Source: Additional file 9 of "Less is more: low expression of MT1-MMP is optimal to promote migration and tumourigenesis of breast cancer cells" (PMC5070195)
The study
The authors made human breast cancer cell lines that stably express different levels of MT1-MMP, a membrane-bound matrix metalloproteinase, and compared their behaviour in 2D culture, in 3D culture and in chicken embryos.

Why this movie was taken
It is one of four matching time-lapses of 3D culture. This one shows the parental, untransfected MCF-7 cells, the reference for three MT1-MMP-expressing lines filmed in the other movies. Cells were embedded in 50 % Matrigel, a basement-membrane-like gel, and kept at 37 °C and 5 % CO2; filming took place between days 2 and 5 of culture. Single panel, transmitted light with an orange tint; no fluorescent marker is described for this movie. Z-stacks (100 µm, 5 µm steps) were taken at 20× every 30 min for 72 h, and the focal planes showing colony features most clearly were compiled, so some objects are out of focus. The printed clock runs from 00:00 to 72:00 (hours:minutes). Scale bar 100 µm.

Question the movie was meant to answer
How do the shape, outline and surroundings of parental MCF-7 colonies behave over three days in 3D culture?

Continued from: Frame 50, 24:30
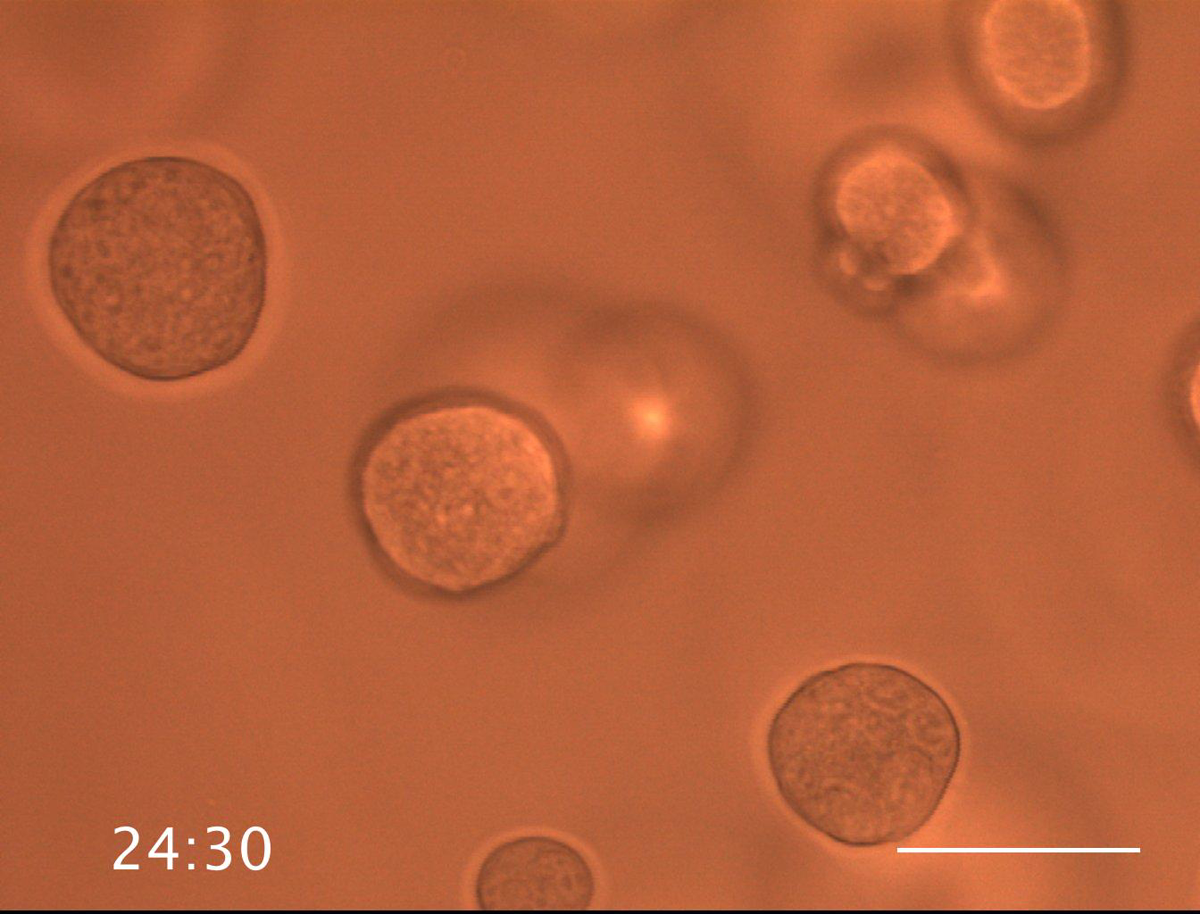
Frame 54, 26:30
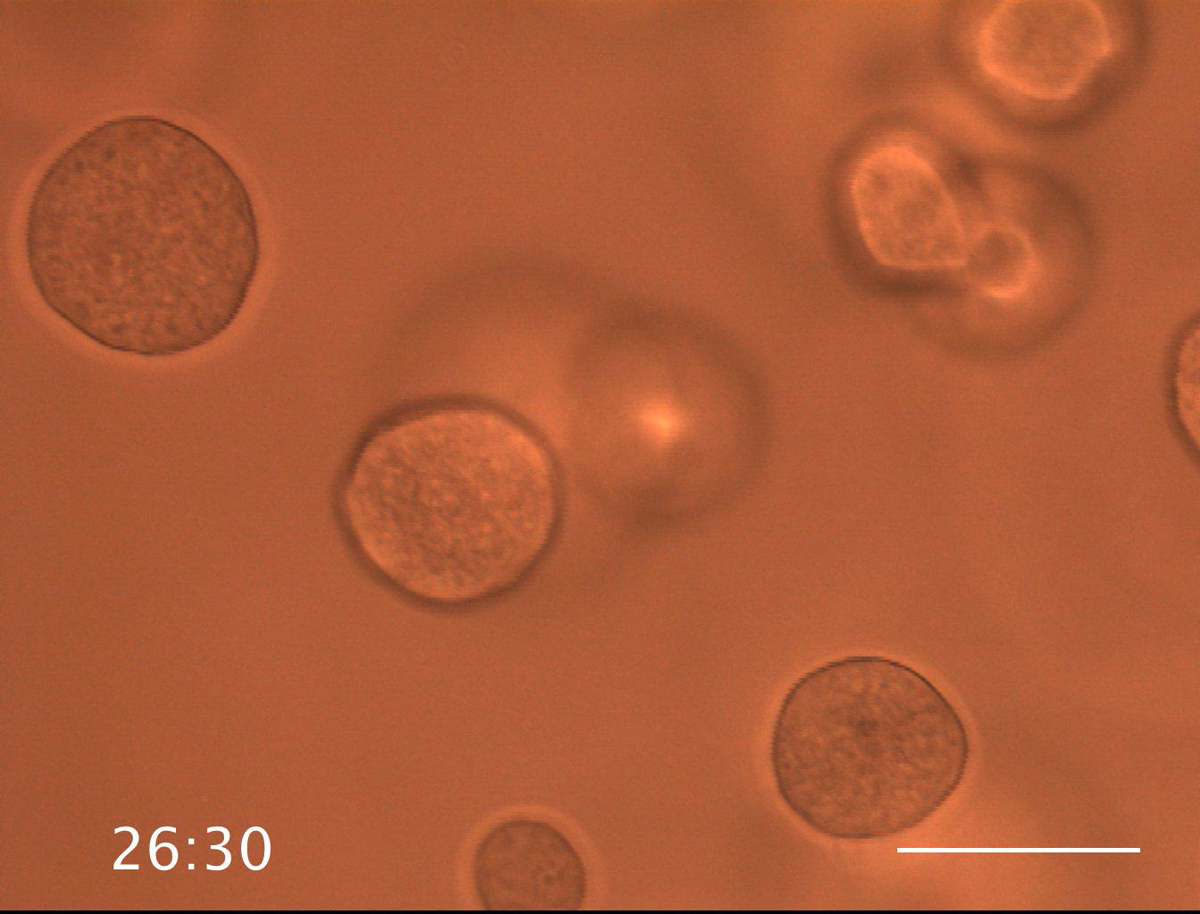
The upper colony's surface recovers quickly: the small bodies on its far rim are no longer visible by 25:00. This favours short-lived blebs that were withdrawn over progressive blebbing death, although a softer focus could hide remnants. The colony then elongates and draws a corner toward its partner by 26:00, as cells pushing or pulling on that side might do.

The corner points at a rounded, bright-rimmed body about 25–30 µm wide, distinct by 26:30. This is probably not a new cell between the colonies but the partner itself: it sits at the centre of the partner's round shadow, and the partner showed the same bright core within a dark ring when it lay alone at 15:00–19:00, as a colony out of the focal plane does here. The upper colony is therefore reaching over or toward the middle of a partner at another depth. The centres stay about 43 µm apart, giving no evidence of fusion.

The far-left colony, almost stationary early on, shifts steadily by about 14 µm while the lower one moves only about 2–3 µm. It also rounds up and gains roughly 5–10% in projected area, against about 3% in the lower colony, which continued growth plus flattening could explain. No cell leaves the colonies whose edges are clear.

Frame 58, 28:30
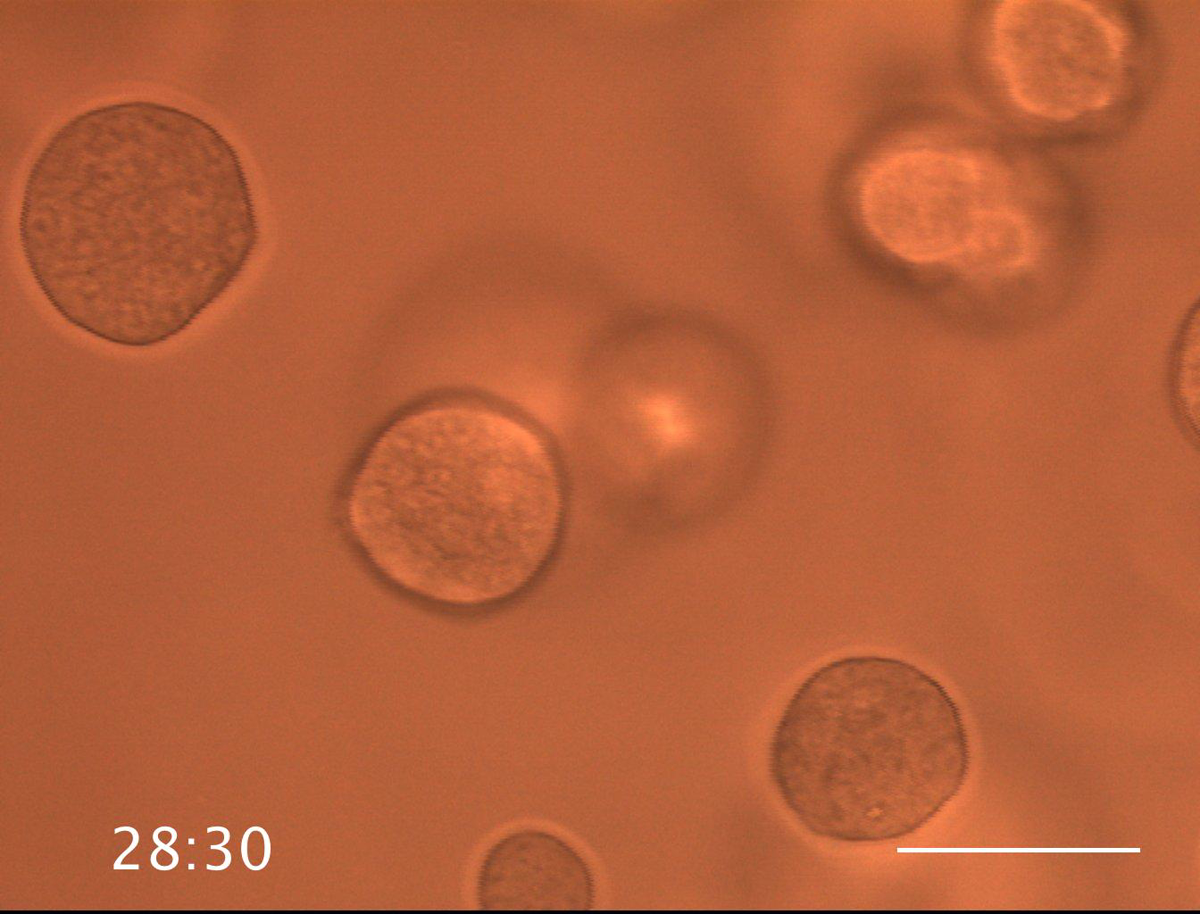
The paired colonies are drawing together again, with the upper colony now moving onto its partner. The upper colony first rounds up, losing the corner that faced its partner, then broadens toward the partner's bright core until no gap remains at 28:30 and one shadow surrounds both. Their centres close from about 44 to 36 µm. New contact through E-cadherin would explain this, but the partner stays blurred while its neighbour is sharper, so overlap at different depths remains possible and fusion is unproven. Still, the separation at 24:30 was not lasting.

The topmost colony also shifts about 7 µm toward the pair and its rim becomes scalloped, consistent with cells bulging locally or loosening their packing.

The far-left colony stays smooth until 28:00, then is angular at 28:30, probably through a local change in contractility or cell crowding. The far-left, central and lower colonies gain only about 2–5% in projected area, too little to measure growth reliably over these two hours. No cells escape from their clear edges.

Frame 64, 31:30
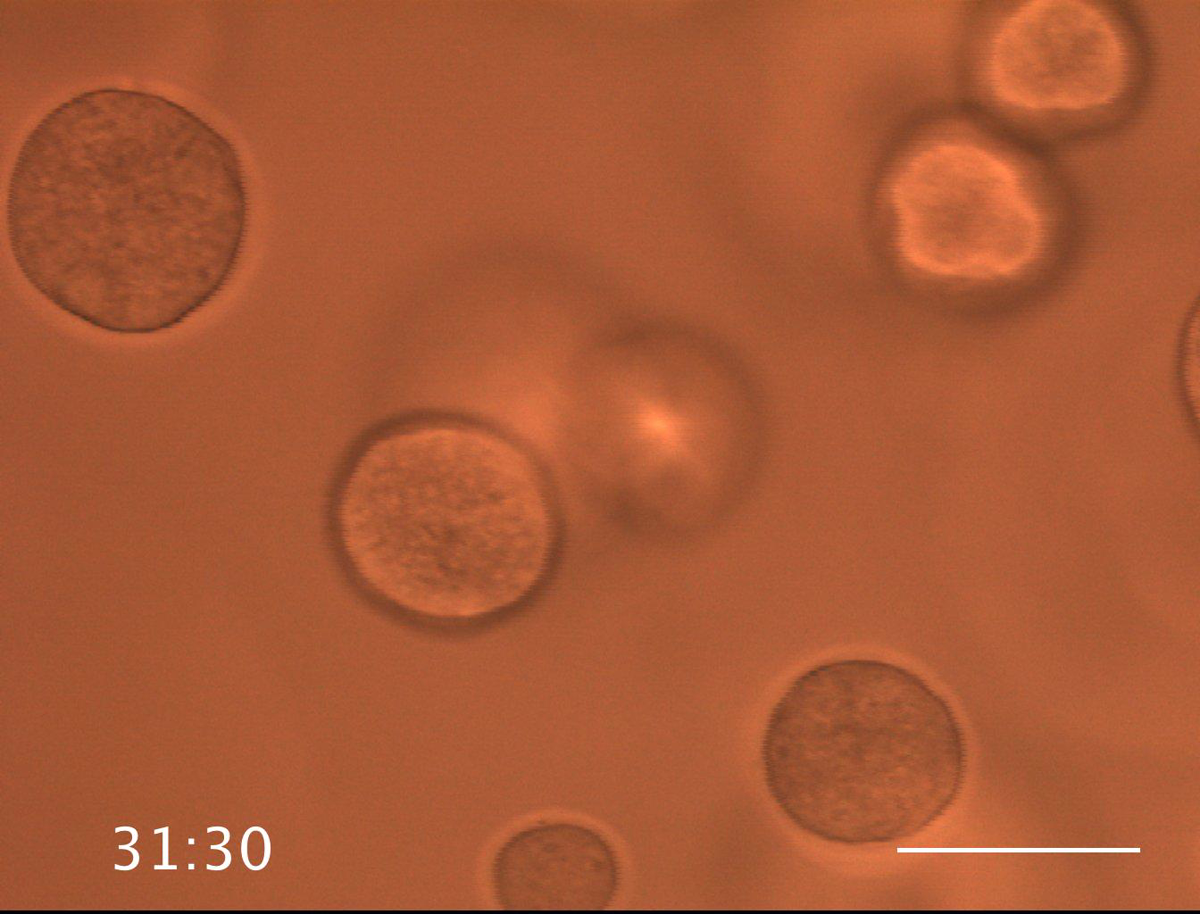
The paired colonies now behave like a merging mass: over about two hours their two-lobed profile contracts into one compact outline. The partner's bright core stays marked off by a seam at 29:00–30:00, is a shallow shoulder by 30:30 and is no longer separable by 31:00. The pair's long axis shortens from about 70 to 64 µm, and the surrounding shadow rounds up with it. Rounding around a shared border is expected when E-cadherin contacts spread and cortical tension pulls two groups together, so fusion becomes more likely than my earlier note at 24:30 allowed. One colony sliding fully in front of the other is still possible. The outline is then indented on its outer side at 31:30, so remodelling continues.

The topmost colony throws off several small rounded bodies at its rim at 29:00–29:30, some facing the pair. At roughly 6–10 µm they are too small for whole cells and look like blebs or fragments; one seems to lie just clear of the rim, and they are largely gone by 31:00. The lower colony's notch at 29:00 closes within an hour. The far-left, central and lower colonies gain only about 2–6% in area, so growth is slight over this interval.

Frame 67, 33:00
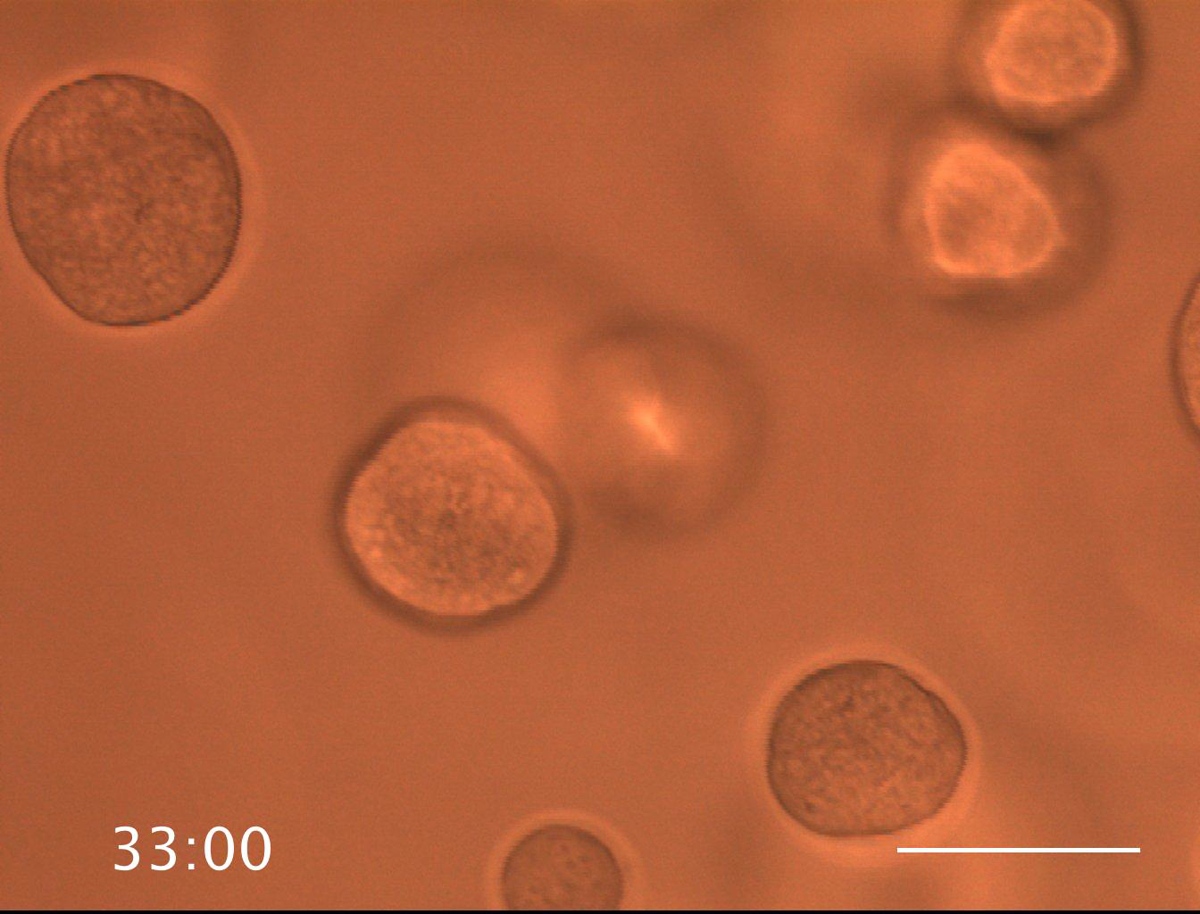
The probably merged colony keeps rearranging, and its two parts may not be fully integrated. Its outer indentation smooths out by 32:00, but by 32:30 a seam marks off a rounded lobe on the side away from the central colony, and that lobe ends in a small tip at 33:00. A cell or small group bulging against cortical tension would explain this. The colony moves about 10 µm in the same direction within its surrounding shadow, which now extends beyond the lobe. This leaves room for a partner lying at another depth, so the single outline at 31:30 was weaker evidence for fusion than I suggested. The topmost colony stays separate.

Elsewhere, the far-left colony raises a corner with a pale cap at 32:00 that is gone by 32:30, again showing rapid reabsorption. The central colony becomes more angular, and the lower one gains a small shoulder on its upper rim, perhaps a shifting rim cell. Projected areas barely change, and no cell is seen entering the gel.

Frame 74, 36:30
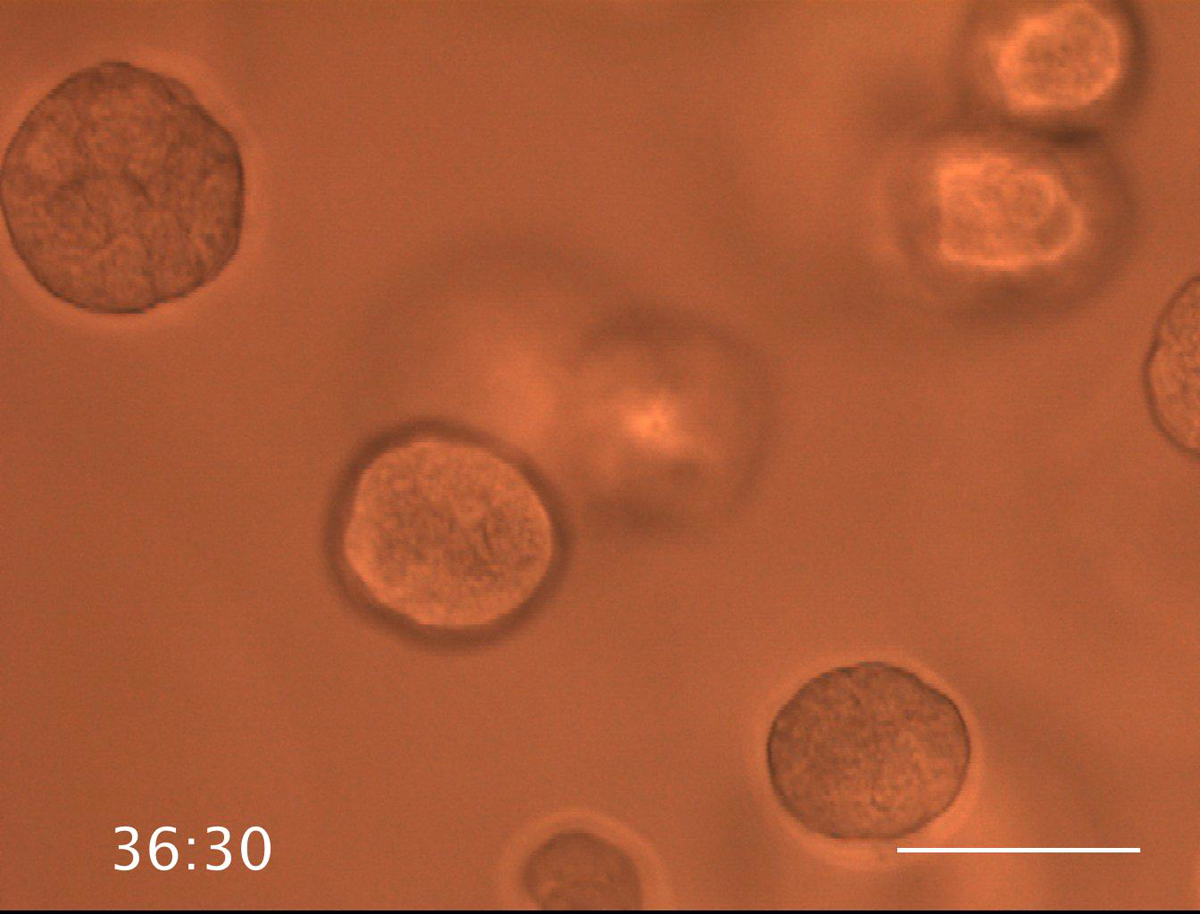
Cells within several colonies become individually discernible, probably because they round up or bulge at the surface while still held together by their junctions. In the central colony, a rounded body about 20 µm wide appears by 35:00. A second sits beside it at 36:00, and both lose their clear outlines by 36:30. Mitotic rounding followed by division would fit, but no chromosomes are resolved, and cells passing through the focal plane or a transient cavity remain possible. The far-left colony, uniformly granular at 33:00, is divided into rounded domains with a scalloped upper rim at 36:30. This suggests looser packing, although focus may help reveal the borders.

The probably merged colony turns blocky and a rounded body stands out on its outer side, so its parts remain incompletely integrated. A colony entering from the right shows rim lobes at 34:00 that are smoothed by 35:00; it bulges again by 35:30 and stays notched.

The lower colony's pointed rim at 35:00 rounds off within an hour. Sizes barely change, and no cell visibly invades the gel.

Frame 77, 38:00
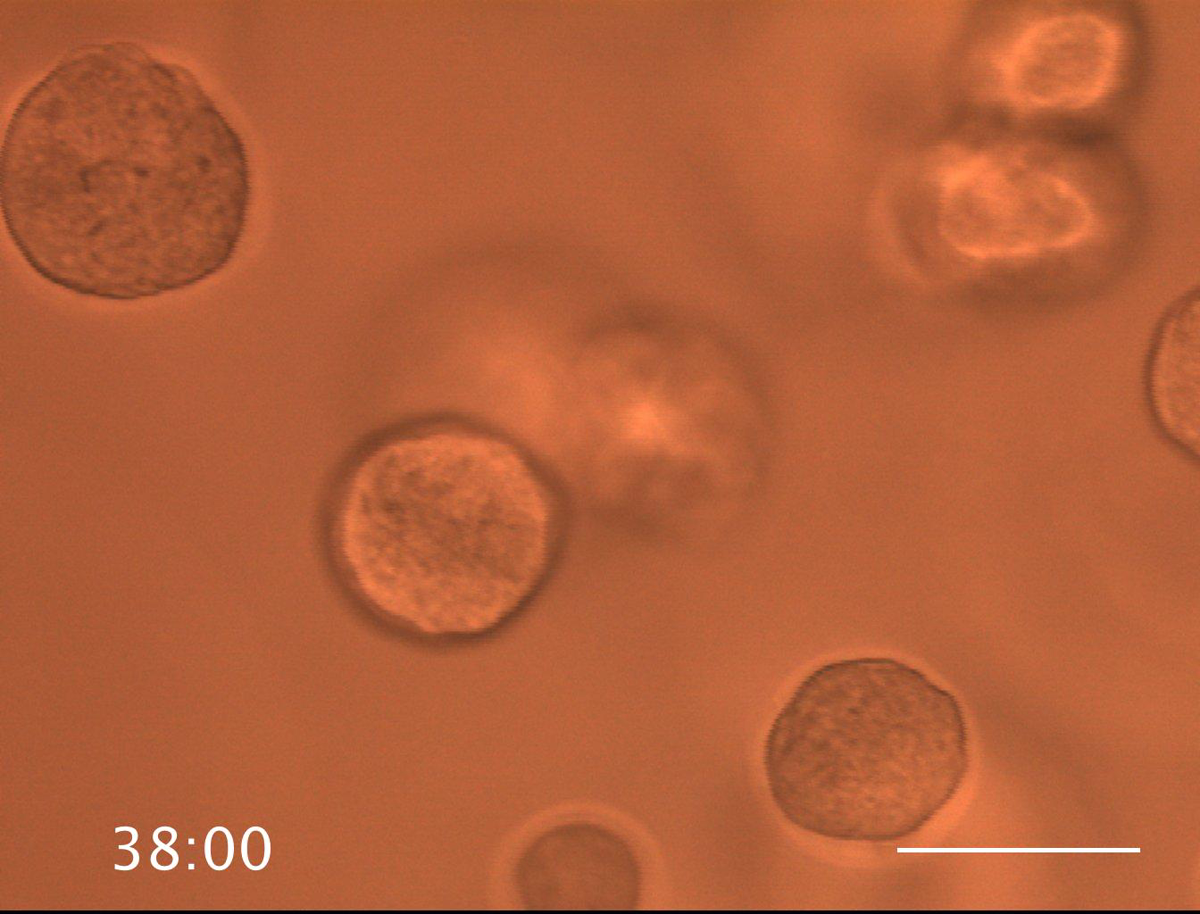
The colonies are tightening again: the cells that stood out at 36:30 blend back into smooth, uniformly granular masses, as expected when junctions and cortical tension recompact a briefly loosened group. The far-left colony's rounded domains fade by 37:30. The small bottom colony is deeply lobed at 37:00 but round and even by 38:00, and the colony at the right edge loses its notch within half an hour. Focus shifts may exaggerate the change. The central colony indents at 37:00, tapers at 37:30 and is nearly circular at 38:00.

Recompaction is incomplete in the far-left colony, where a cap about 23 µm wide but only 8 µm high rises from the upper rim at 37:00 and spreads into a broader, thin fringe by 38:00. The cap is clear and thin-walled, without the granules of the colony beneath it, so a membrane bleb is at least as likely as a bulging cell; it remains attached.

The probably merged colony's outer body is indistinct by 37:00, leaving a tapered end, so that body is weak evidence of poor integration. A crescent on its inner side still allows a partner at another depth. Sizes barely change, and no cell visibly invades.

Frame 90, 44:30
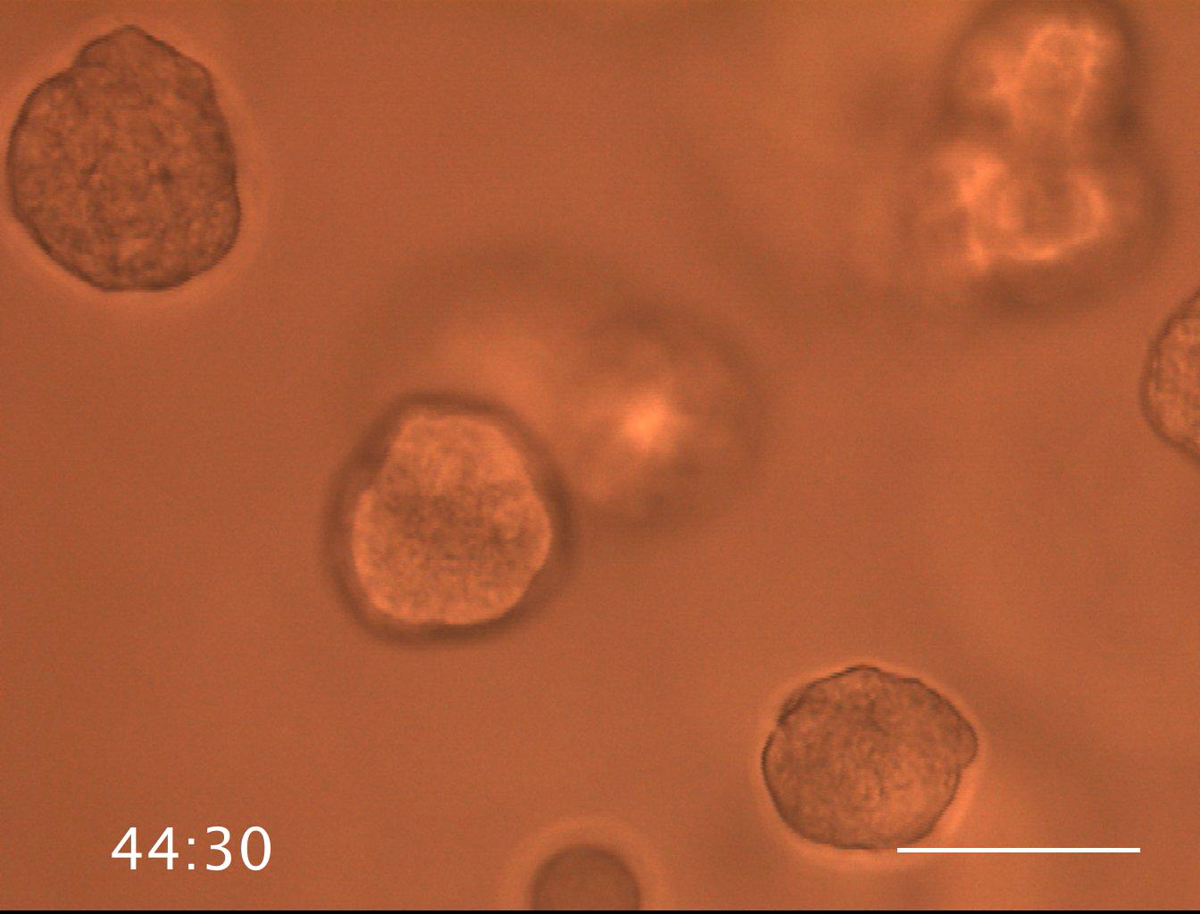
The colonies are losing their smooth roundness again, and this time some bulges last for hours, so cells at the rim are not always reabsorbed quickly. The far-left colony draws its top into a blunt cone by 41:00 that persists to 44:30, while a shallower bulge on its right flank flattens again. The lower colony keeps a rounded shoulder on its right rim over the same period. Crowding by new cells or locally weaker cortical tension could hold these shapes.

The central colony carries a rounded, roughly cell-sized body on its rim at 41:00 that is gone by 42:30. It may be a cell briefly squeezed out and taken back, a large bleb or a dying cell lost from focus. The colony then narrows at its upper end.

The topmost colony and the probably merged one lose the dark gap between them, giving a continuous waisted profile by 44:30. Contact is likely, though both are blurred and fusion is unproven. Projected areas change little, and no cell visibly invades the gel.

